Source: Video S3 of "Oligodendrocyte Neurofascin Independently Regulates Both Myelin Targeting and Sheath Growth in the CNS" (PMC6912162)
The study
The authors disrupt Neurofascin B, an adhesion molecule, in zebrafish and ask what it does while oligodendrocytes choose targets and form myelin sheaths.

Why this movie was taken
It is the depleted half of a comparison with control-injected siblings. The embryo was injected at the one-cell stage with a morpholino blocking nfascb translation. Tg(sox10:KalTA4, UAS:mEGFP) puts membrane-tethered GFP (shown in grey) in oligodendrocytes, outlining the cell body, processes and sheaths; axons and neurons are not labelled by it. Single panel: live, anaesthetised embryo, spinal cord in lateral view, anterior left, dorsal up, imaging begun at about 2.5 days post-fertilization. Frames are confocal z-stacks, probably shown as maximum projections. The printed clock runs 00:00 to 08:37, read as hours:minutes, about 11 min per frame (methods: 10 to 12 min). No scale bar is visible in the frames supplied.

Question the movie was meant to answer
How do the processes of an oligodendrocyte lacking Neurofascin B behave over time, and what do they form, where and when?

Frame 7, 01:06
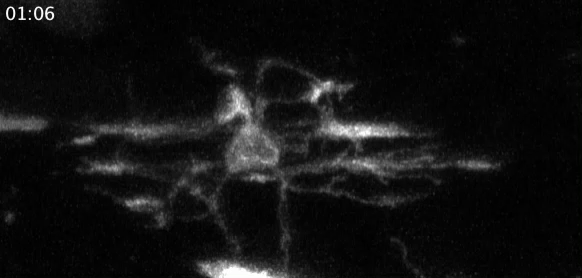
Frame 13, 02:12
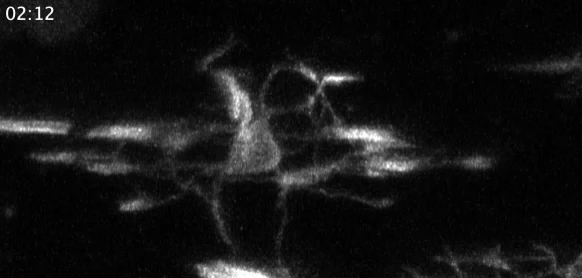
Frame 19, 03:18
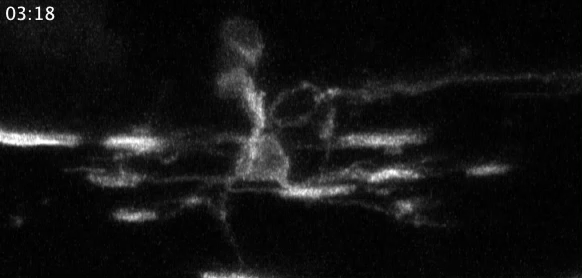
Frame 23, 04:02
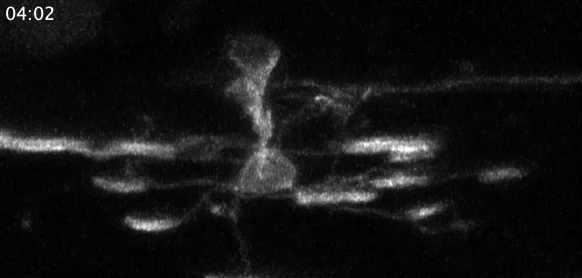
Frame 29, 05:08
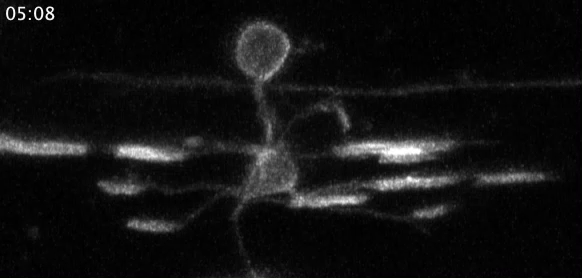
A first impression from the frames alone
One process covers two rounded targets in turn, then keeps only the far one and closes around it. Seen: curved membrane appears beside the soma at 00:33 and swells into a near profile by about 02:45. A fine dorsal tip wavers near the later far site until about 02:34. An oval appears there at 02:56, is a cup at 04:02, nearly closed at 04:24 and closed by about 05:08. The near flap is lost by 04:24. The shell keeps a nearly constant, soma-like size to 08:37 while its stalk thins, as the axonal sheaths' stalks do. Established: wild-type oligodendrocytes sometimes wrap neuronal cell bodies. Inference: the cell may choose between two rounded targets by probing, spreading, choosing and closing, as it would between axons, so low Neurofascin B may weaken which partner is chosen rather than the wrapping programme. The partner is unlabelled and there is one cell.

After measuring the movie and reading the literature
Myelin cell loses one flap, wraps beyond it
In one zebrafish oligodendrocyte with low Neurofascin B, an arm spread a flap near its own cell body, began a second one further out, then lost the first while the second closed into a lasting shell around a cell-sized object.

The key test cannot be run: neurons are unlabelled and there are no optical planes, so nobody can say from this movie what lay under the near flap. Everything below concerns one arm of one cell.

Oligodendrocytes normally wrap axons and back away from neuronal cell bodies. With little Neurofascin B they often wrap cell bodies too. The first reader proposed that this cell handled two rounded targets in turn and kept the far one.

The sequence is largely real. After drift is removed, a bright strap rises from the soma at frames 4-5 and spreads a flap to the left. It peaks at frame 17 at every threshold tried, falls below half by frames 22-24 and is nearly gone by frame 29. An oval appears further dorsally at frame 17 and becomes a complete rimmed shell by about frame 28, with diameter 58-63 px to the end.

Three parts did not hold. The two profiles overlap, mostly at frames 17-24, so 'in turn' is too strong. The near flap is a hook or wedge that never closes, and circle fits are unstable. The two lobes are clearly separate only at frames 17-19; the dip between them almost vanishes at frames 20-23.

One new measurement went against my reading. From frame 22 to 29 the far signal doubles while near flap and strap dim, and their sum changes little. That is what one sheet moving outward into the shell would give. I therefore put withdrawal from a second structure at about 45% and redistribution at about 40%. Choice between targets is not shown.

The far shell is ordinary here. Figure 5C' shows this same cell, mirrored, with an arrow on it. Wraps also last in both other deficient movies opened, S4 and S11 (Fig 6L). The control in S5 makes a similar strap and flap, then withdraws. The paired event occurs in none of the five other movies.

The paper does not describe the near flap and counts retractions only from axons. The nearest outside work, PMC6805957, already saw retraction from cell bodies in cntn1b and caspr mutants. What remains new is one cell in which a near flap is lost while a far wrap on the same arm closes. Counting flaps kept and dropped per labelled soma, in z-stacks of control, depleted and rescued embryos, would settle it.

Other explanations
1. The near flap is part of one sheet on its way to the far shell, not a second contact (about 40%). For: from frame 22 to 29 the far signal rises 104 to 204 while near falls 46 to 9 and strap 154 to 63, with the sum only 304 to 276 (thousands of grey levels); the dip between lobes is lost at frames 20-23. Against: from frame 17 to 19 the far signal doubles (43 to 92) while the sum rises 260 to 283, so early growth is partly new signal; near has its own outline. A projected sum is not true conservation, and withdrawal with reuse of membrane would look alike.

2. Abortive sheath on an axon tract (about 12%). For: a thin horizontal process from elsewhere crosses at aligned y about 60-65 from about frame 24, as the flap goes. Against: the wedge is about 30 px tall.

3. Projection, focus or drift artefact (about 3%). For: no z planes. Against: survives alignment and four thresholds, neighbouring sheaths persist.

4. Active comparison of two somata, keeping one (under 15%, inside the best explanation). For: overlap then loss. Against: independent fates give the same sequence; 1 of 1 cell.

5. Morpholino toxicity. Against: mutants and mRNA rescue agree in the paper, but for wrapping only, not for this sequence.

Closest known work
Nearest: PMC6912162 (source, opened): same far shell and route; near flap not described.
Nearest outside: PMC6805957 (opened): zebrafish cntn1b, caspr and nfascb mutants wrap neuronal cell bodies; time-lapse shows retraction from them in wild-type and in cntn1b and caspr mutants (p=0.44). Same: leaving cell bodies survives loss of this adhesion system. Differs: 3-4 dpf, 30-min intervals, nfascb not named among the lines with retraction, no two contacts on one arm.
PMC5912901 (opened): 11/13 wild-type and 21/78 kif1bp mutant cell-body profiles retracted from 4 to 8 dpf; other cause, days not hours.
PMC10198724 (opened): about 80-90% of early axonal ensheathments are lost; axons, not somata.
PMC7523326 (abstract only): sampling of axons.
Left as new: one cell in which a near flap is lost while the far wrap on the same arm is completed, under Neurofascin B knockdown.

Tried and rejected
Threshold-based stalk width: set by the cutoff after frame 28 (0-10 px). Circle fits to prove a round near target: unstable, not used as proof. My earlier statement that saturation prevents a signal budget was wrong: near and far boxes have none, and the budget favours the redistribution rival, so I lowered my probability. A small round patch in S4 (frames 23-28) merges into an axonal sheath by frames 29-40, so it is not a repeat. The first reader's comparison of shell-stalk thinning with axonal-sheath stalks was not measured. Target identity could not be tested.

